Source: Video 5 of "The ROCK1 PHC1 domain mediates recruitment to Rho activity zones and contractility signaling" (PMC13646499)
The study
The authors use TIRF microscopy, which shows fluorescence close to the attached cell membrane, to study how the kinase ROCK1 is linked to the small GTPase Rho during contraction pulses in adherent human U2OS cells. They focus on PHC1, a tandem domain at the C-terminal end of ROCK1.

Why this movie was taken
It is a local perturbation test. GEF-H1 C53R, a constitutively active Rho activator, is fused to mTurquoise2 and eDHFR. A HaloTag receptor (tagged with mCitrine, not shown) is immobilised at the membrane and carries a photocaged dimerizer. A single focused 405 nm pulse at time 0 is meant to bring GEF-H1 C53R to a small membrane spot. Panels A and B are two cells. In each, left is GEF-H1 C53R and right is an mCherry-tagged ROCK1 domain: monomeric PHC1 (mPHC1) in A, and mPHC1 with four point mutations (L1199A/F1174A/E1203K/A1292R, label mPHC1mutCPH) in B. Grey level shows fluorescence. One frame every 10 s; printed clock from −03:00 to 07:50 min:sec. Scale bars 10 µm.

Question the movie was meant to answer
After the light pulse, what does each fluorescent signal do over space and time, and does this differ between the two ROCK1 constructs?

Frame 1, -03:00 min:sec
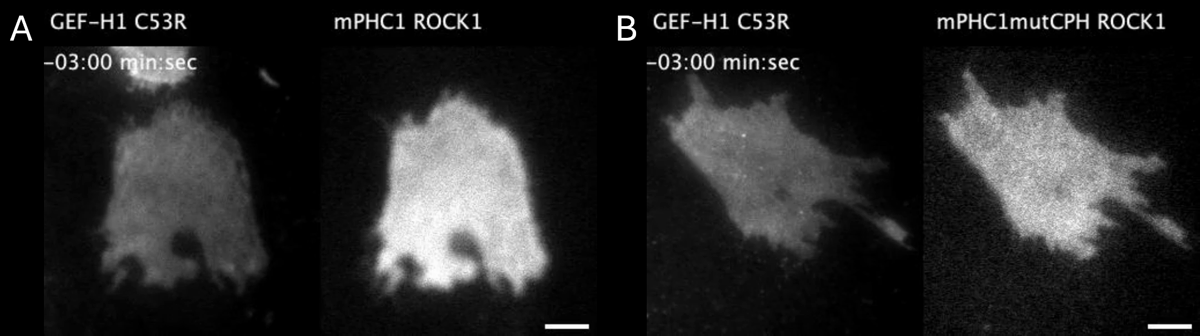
Both U2OS cells are at rest three minutes before the pulse, with the Rho activator still dispersed. GEF-H1 normally loads Rho with GTP. Active Rho promotes actin assembly and, through ROCK, myosin II contraction, and in these cells that network can fire as local pulses. GEF-H1 is known to be held inactive on microtubules. The C53R mutant escapes that hold, so its position should largely decide where Rho is switched on. Uncaging the dimerizer should trap it at one spot on the membrane through its eDHFR tag. The readout is ROCK1's PHC1, a PH domain split by an inserted C1 domain (PMC13737125), which lacks the kinase, so its recruitment would show what this tail can sense by itself. The construct names assign all four mutations to the PH part, so they probably disable a binding surface there and leave C1 unmutated.

GEF-H1 C53R is fairly even across each attached footprint, with no focus beyond a few tiny puncta. Both PHC1 versions also fill the footprint without a patch, as expected for protein diffusing near the membrane, though TIRF alone cannot separate this from uniform weak binding. The dark notches along cell A's lower margin and a small dark pit inside cell B appear in both channels, so the membrane there is probably unattached or lifted. Brightness between constructs may reflect expression or display scaling, so each cell is its own baseline.

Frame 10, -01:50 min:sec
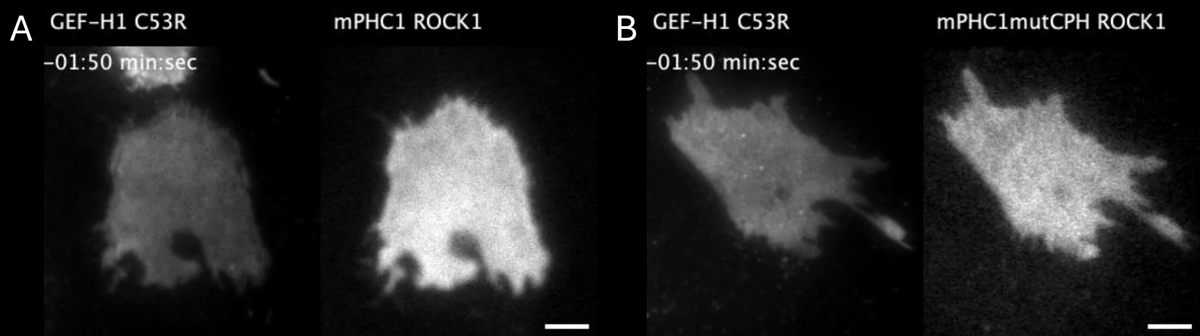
Both cells stay at their resting baseline, with no sign that either ROCK1 tail gathers at the membrane on its own before the pulse. GEF-H1 C53R remains spread across both footprints. Being constitutively active is therefore not enough to give it a focus, probably because the undimerized protein is still mostly cytosolic and meets membrane Rho only diffusely.

mPHC1 is brighter across the broad lower half of cell A than near its top. This shading persists and neither sharpens nor travels, so it more likely reflects closer membrane apposition or uneven illumination than a Rho pulse. Its level holds within about 1% in every part of the cell, so bleaching and loss from the membrane are both negligible over this minute.

The cell edges make only small local adjustments, and the notches in cell A persist, so neither cell shows an overall contraction. In cell B the mutant also stays diffuse, so the two constructs cannot yet be told apart by their behaviour.

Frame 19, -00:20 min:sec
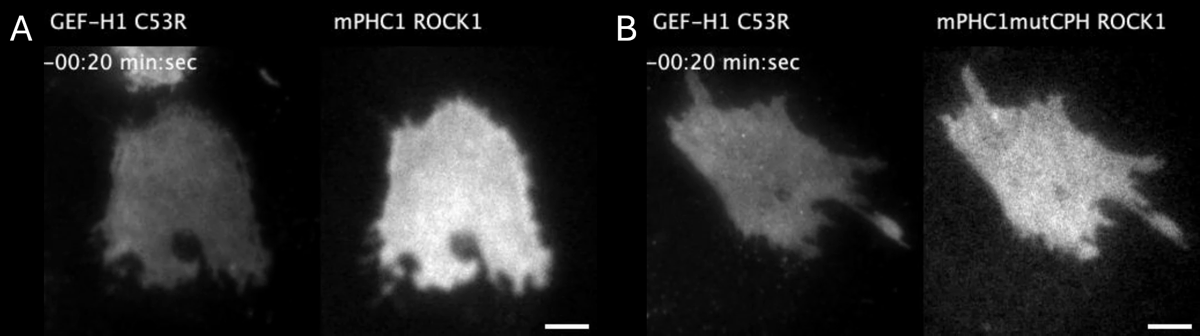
Both cells reach the last moments before uncaging still at baseline, so across the pre-pulse recording neither cell fires a spontaneous pulse strong enough to gather either ROCK1 tail. GEF-H1 C53R stays spread across both footprints. mPHC1 keeps the same broad shading toward cell A's lower half, which further supports cell geometry or illumination over Rho activity, since Rho pulses in these cells would be expected to rise and fall or move within minutes.

Cell A's lower-left margin does remodel slightly: the thin process bordering the small notch fades and breaks up, so that strip of membrane is probably retracting or lifting off the substrate. The rest of the outline holds, which suggests ordinary edge turnover rather than a contraction of the whole cell.

In cell B, the mutant shows one faint punctum near the upper-left end, possibly a vesicle, and remains otherwise diffuse. A local patch after the pulse would therefore stand out clearly in either cell.

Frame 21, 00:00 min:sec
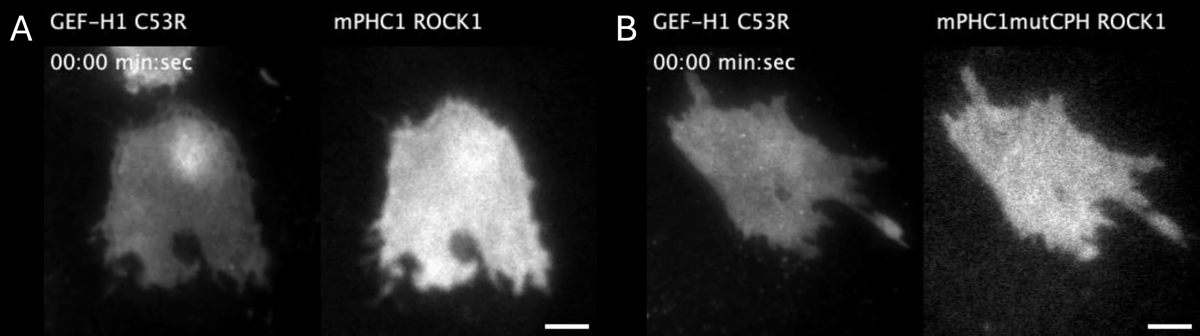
Both cells begin trapping GEF-H1 C53R at one spot on the membrane, cell A faster than cell B. In cell A the activator was even ten seconds earlier and now stands about 2.2-fold above its resting level in a focus with a soft halo, roughly 11 µm across at half height. In cell B it is up about 1.4-fold as a faint, broad cloud. Uncaged dimerizer on the HaloTag receptor is probably capturing the eDHFR tag as cytosolic protein diffuses past. The halo may reflect scattered uncaging light or receptor that is not perfectly immobile. Direct excitation of mTurquoise2 by the 405 nm pulse could add to this frame, so persistence will be the test.

mPHC1 already rises by about 20% over the same area in cell A, which had been a dimmer part of this cell. That fits Rho being loaded and the ROCK1 tail binding within seconds. In earlier work, acute GEF-H1 C53R recruitment also raised a Rho sensor within seconds (PMC7710677). In cell B the mutant does not change, but its activator has only begun to gather, so this is not yet a fair comparison. Neither cell's outline contracts.

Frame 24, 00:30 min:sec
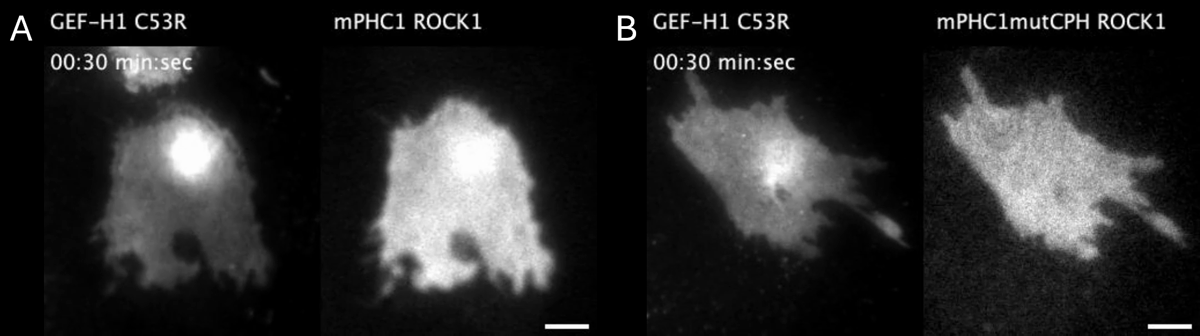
Both cells now hold GEF-H1 C53R at a membrane spot, but only intact mPHC1 follows it. In cell A the activator builds over about 20 s and then changes little where it can still be measured, although its centre reaches the display limit. This growth and persistence argue against a brief 405 nm excitation flash and support continued capture by uncaged dimerizer. mPHC1 nearly reaches its plateau by 10 s and holds it, at least 25% above rest, with its centre also clipped by the display. Elsewhere in the cell mPHC1 falls by a few percent, as expected if the patch draws on a diffusible pool. The likely cause is local loading of Rho with GTP, which the ROCK1 tail binds directly or through a linked membrane change.

Cell B's patchier activator focus, begun at time zero, is still strengthening and is about 2.5-fold above rest, yet the mutant stays flat to within about 2%. Cell A's mPHC1 had already responded when its activator was up only about 2.2-fold, so a weaker focus alone is an unlikely explanation, and the mutated surfaces probably matter for recruitment. This movie still does not measure Rho itself. Neither cell visibly contracts, so mPHC1 recruitment precedes any large shape response.

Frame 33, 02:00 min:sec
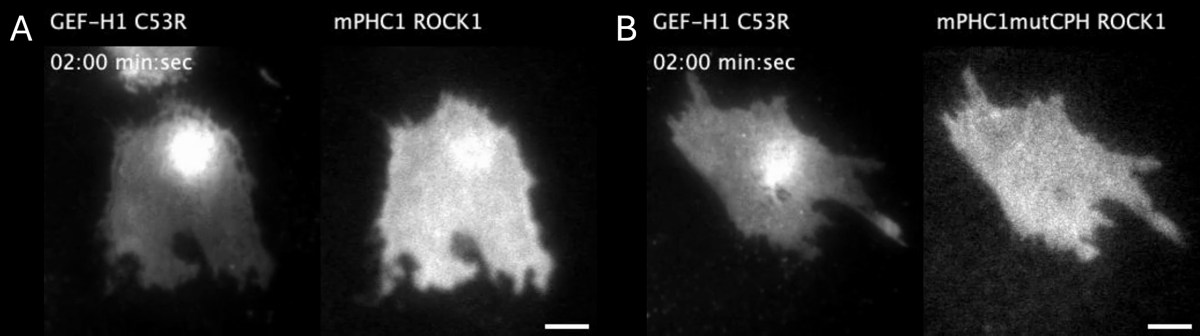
Both cells now hold the activator in a lasting membrane patch, but intact mPHC1 is already starting to leave the flanks of its own. In cell A, the activator 6-8 µm from the centre stays more than twofold above rest for the full 90 s, while the signal far from it falls slightly, consistent with capture draining the mobile pool, though bleaching could contribute. Over the same flank mPHC1 slips from about 15% to 8% above rest, and the clipped core of its patch shrinks, while mPHC1 elsewhere falls by only about 2%. Bleaching would dim the whole cell alike, so the patch is probably losing bound protein while its centre stays strong. A fast Rho rise followed by slower decay is known after acute GEF-H1 C53R recruitment, and was attributed to delayed inhibition of GEF-H1 by myosin (PMC7710677).

Cell B's activator focus strengthens over the first minute and then levels off, but the mutant stays diffuse. This makes slow recruitment a less likely explanation and strengthens the case for a binding defect.

Cell A's margin beside the patch becomes more folded, with narrow dark gaps opening in the activator channel. The membrane there is probably ruffling or lifting, perhaps through Rho-driven actin and myosin. In cell B, membrane fills in along the base of the long thin process. Neither footprint contracts as a whole.

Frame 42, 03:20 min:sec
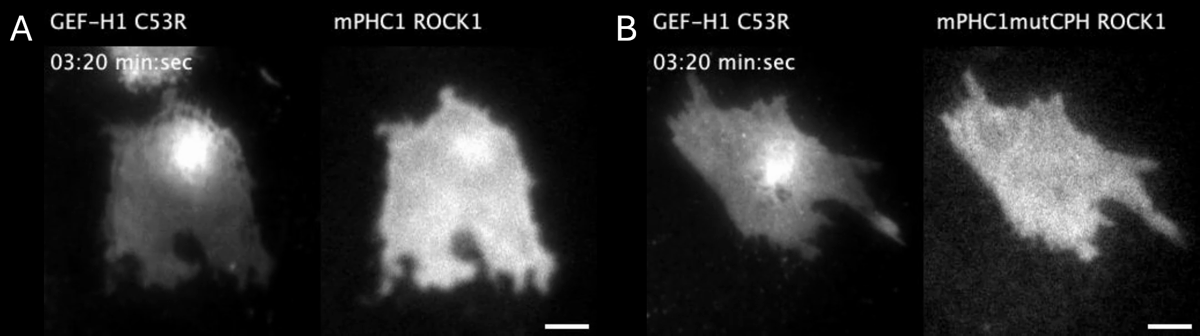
In cell A the Rho activator and its ROCK1 readout are separating: the GEF-H1 C53R patch holds its ground while the mPHC1 patch contracts inward. At the flank, 6-8 µm from the centre, the activator is still about twofold above rest, but mPHC1 there has dropped to about 3% above rest, and only the innermost few micrometres keep an enrichment near 25%. mPHC1 outside the patch is steady over this interval, so bleaching cannot explain the loss. Active Rho is probably falling first where captured activator is sparser, perhaps as myosin builds up and inhibits GEF-H1, although neither was imaged. There is no second rise and no travelling front. Momentary dimming of the activator patch coincides with dimming of the whole cell in that channel, so it is not loss of protein.

Cell B also keeps its activator patch, yet the mutant still shows no enrichment there, which makes a mere delay less likely still. The dark pit beside this patch is unchanged from before the pulse in both channels, so it is a standing gap in attachment and not a response to Rho.

Cell A's margin near its patch becomes more finely gapped, and a protrusion about 2 µm long extends from its upper-left corner, away from the patch. Neither footprint contracts overall.

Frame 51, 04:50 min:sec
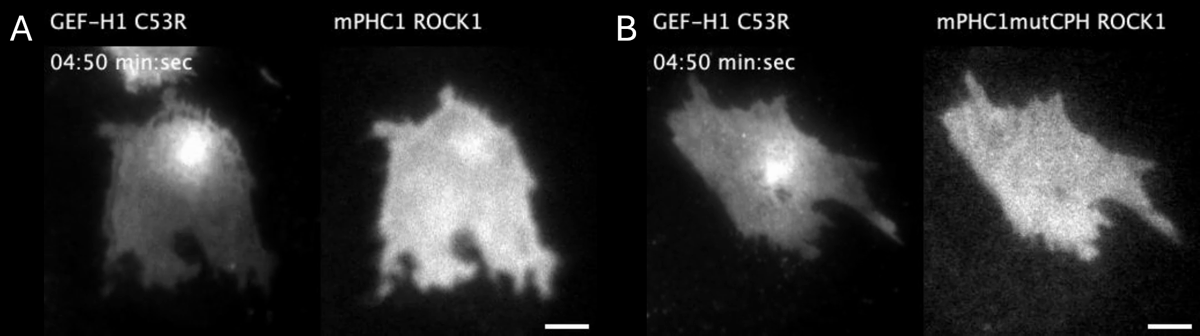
The activator stays put in both cells, but cell A's mPHC1 patch keeps shrinking, so the ROCK1 tail is not in a steady state. Its flank is back at resting level and the core has eased from about 25% to 20% above its surroundings, while mPHC1 elsewhere in the cell is nearly constant. The GEF-H1 C53R flank remains about twofold above rest. Captured activator is therefore not sufficient to keep mPHC1 bound, which fits a slow negative feedback on Rho loading, as known for myosin and GEF-H1 (PMC7710677). The size of the saturated activator core jumps between successive frames together with the brightness of the whole cell, so these jumps are not protein arriving or leaving.

Cell B keeps its activator focus, only slightly dimmer, while the mutant remains unenriched almost five minutes after uncaging. That favours a lasting binding defect over slow recruitment, though Rho activity in this cell was not measured.

Cell A's upper-left corner extends its thin protrusion to roughly 4 µm, and its margin beside the patch holds a row of narrow spikes separated by gaps. These may be ruffles or retraction fibres left as membrane pulls back under local tension. Because both footprints otherwise keep their outlines, any contraction remains local, probably resisted by adhesions.

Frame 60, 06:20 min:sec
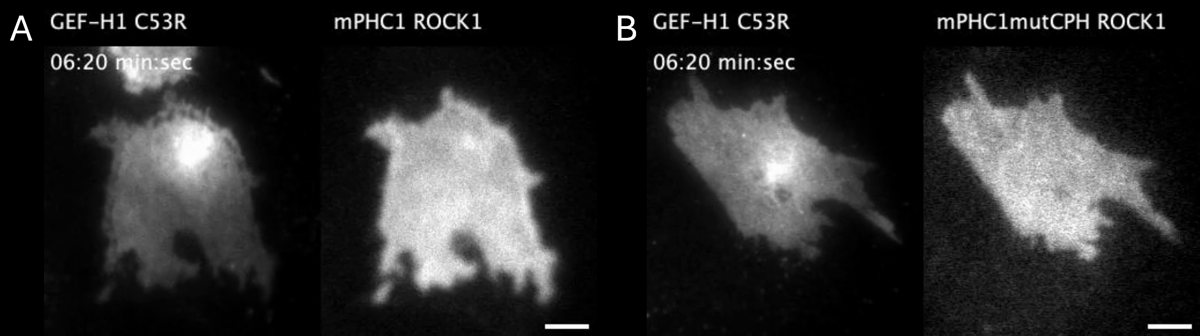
Cell A continues to lose mPHC1 from a site that still holds the activator more than six minutes after uncaging. The mPHC1 core has fallen from about 20% to 12% above its surroundings and is reduced to a small spot at the patch centre, while the area around it is at or slightly below its resting level. The GEF-H1 C53R flank is still about twofold above rest. mPHC1 in the rest of the cell has not dimmed further, so bleaching cannot account for this, and bound mPHC1 is probably leaving as active Rho declines. Myosin inhibition of GEF-H1 is the best supported cause from earlier work (PMC7710677); RhoGAP recruitment would be a further guess.

Cell B keeps its focus, and the mutant still does not gather, so nothing yet suggests delayed binding.

Cell A's upper-left protrusion broadens into a small fan and a short process appears on its right margin. Edge extension therefore continues outside the patch, and neither footprint contracts as a whole; both have grown by a few percent since the pulse.

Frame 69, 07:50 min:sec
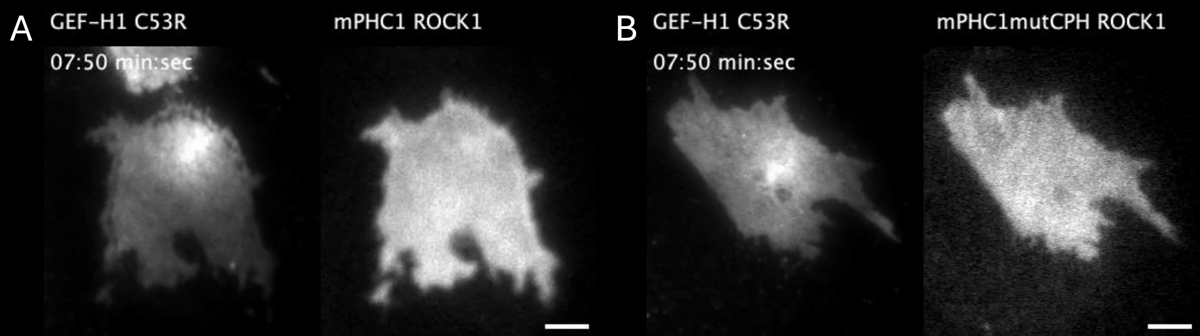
Both cells still hold the activator where it was captured, while intact mPHC1 keeps only a faint remnant at the centre of cell A's patch, about 10% above its surroundings, where there was none before the pulse. GEF-H1 C53R is dimming slowly, but its flank remains about 1.9-fold above rest, so most of the mPHC1 has left a site that still carries abundant activator. This uncoupling fits falling Rho activity under delayed feedback. mPHC1 in the rest of the cell stays level, so bleaching is not the main cause.

Cell B's focus persists and the mutant never gathers. Across the movie, intact mPHC1 therefore rises with local activation within about 10 s and then decays over minutes from the edge of the patch inward, whereas the mutant shows no detectable response. That fits loss of a binding surface, with the unmeasured Rho activity and the single cell per construct as the main caveats.

Spikes and gaps remain beside cell A's patch, and its corner protrusion now reaches about 6 µm. Neither footprint contracts overall.

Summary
GEF-H1 C53R loads Rho with GTP, so tethering it to membrane should create a local zone of active Rho that ROCK1's tail can sense. From −03:00 to −00:10 the activator and both tails stayed diffuse, with no spontaneous pulses. At 00:00 both cells began capturing the activator at one spot. Cell A built it up over about 20 s; cell B started more weakly and strengthened for about a minute. Intact mPHC1 was already up about 20% at cell A's spot at 00:00 and nearly reached its plateau by 10 s, at least 25% above rest. It then left the patch from the outside in: the flank was falling by 01:00 and was back at rest before 04:50, and the core dropped from about 25% to 10% above its surroundings between 03:20 and 07:50. The mutant never gathered in cell B.

Both activator patches stayed in place without travelling or pulsing, and lost some core brightness while their outskirts broadened slightly. mPHC1 outside the patch fell by a few percent around the pulse and then stayed level. Neither footprint contracted as a whole, although the edges remodelled. Rho activity itself was not imaged.

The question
GEF-H1 C53R changes from diffuse to a local, lasting membrane patch in both cells. Intact mPHC1 forms a matching patch within seconds that decays over minutes, whereas the mutant shows no detectable enrichment, with changes of about 2% or less at the site. The key comparison is −00:20 against 00:30, with 04:50 arguing against slow mutant binding and 03:20 to 07:50 showing mPHC1's decline.

The movie answers the descriptive question clearly for these two cells, but only partly establishes the cause. Loss of a binding surface on the PH part is the likely reading. Cell B's weaker activator is an unlikely excuse, because its rise of about 2.5-fold exceeds the roughly 2.2-fold rise at which mPHC1 had already responded in cell A. The study's movies of spontaneous pulses agree: where the activator rises by about 45%, mPHC1 rises about 16% in one cell, whereas the same mutant rises about 3% in another. The single cell per construct here and the absence of a Rho readout remain limits, and the combined mutations cannot identify which residue matters.

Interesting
First, mPHC1 mostly leaves while abundant activator remains, and bleaching is unlikely to explain it because the rest of the cell does not dim in step. In earlier work, acute GEF-H1 C53R recruitment gave a fast Rho rise and a slower decay, with myosin arriving over minutes as the negative feedback (PMC7710677). That is the best candidate, but RhoGAPs, or the activator's own PH domain occupying active Rho, as shown for a related GEF at high concentration (PMC12113259), could also contribute. Confidence is high in the decline and moderate in the cause. Imaging a Rho sensor and myosin together, with myosin inhibition, would test it.

Second, narrow gaps and spikes become clearer along cell A's margin beside its patch. Local actomyosin tension may lift membrane there. Confidence is low, because some dark gaps at that margin precede the pulse. The dark pit beside cell B's patch precedes the pulse unchanged and is not evidence of a response. A membrane marker and ROCK inhibition, compared with inactive GEF-H1, would help.

Third, cell A extends a corner protrusion away from its patch from about 03:10, reaching about 6 µm by the end. Local Rho could bias Rac-driven protrusion elsewhere, but ordinary edge turnover is equally plausible, so confidence is low. Edge tracking across many cells, with a Rac biosensor and light-only controls, would test this.

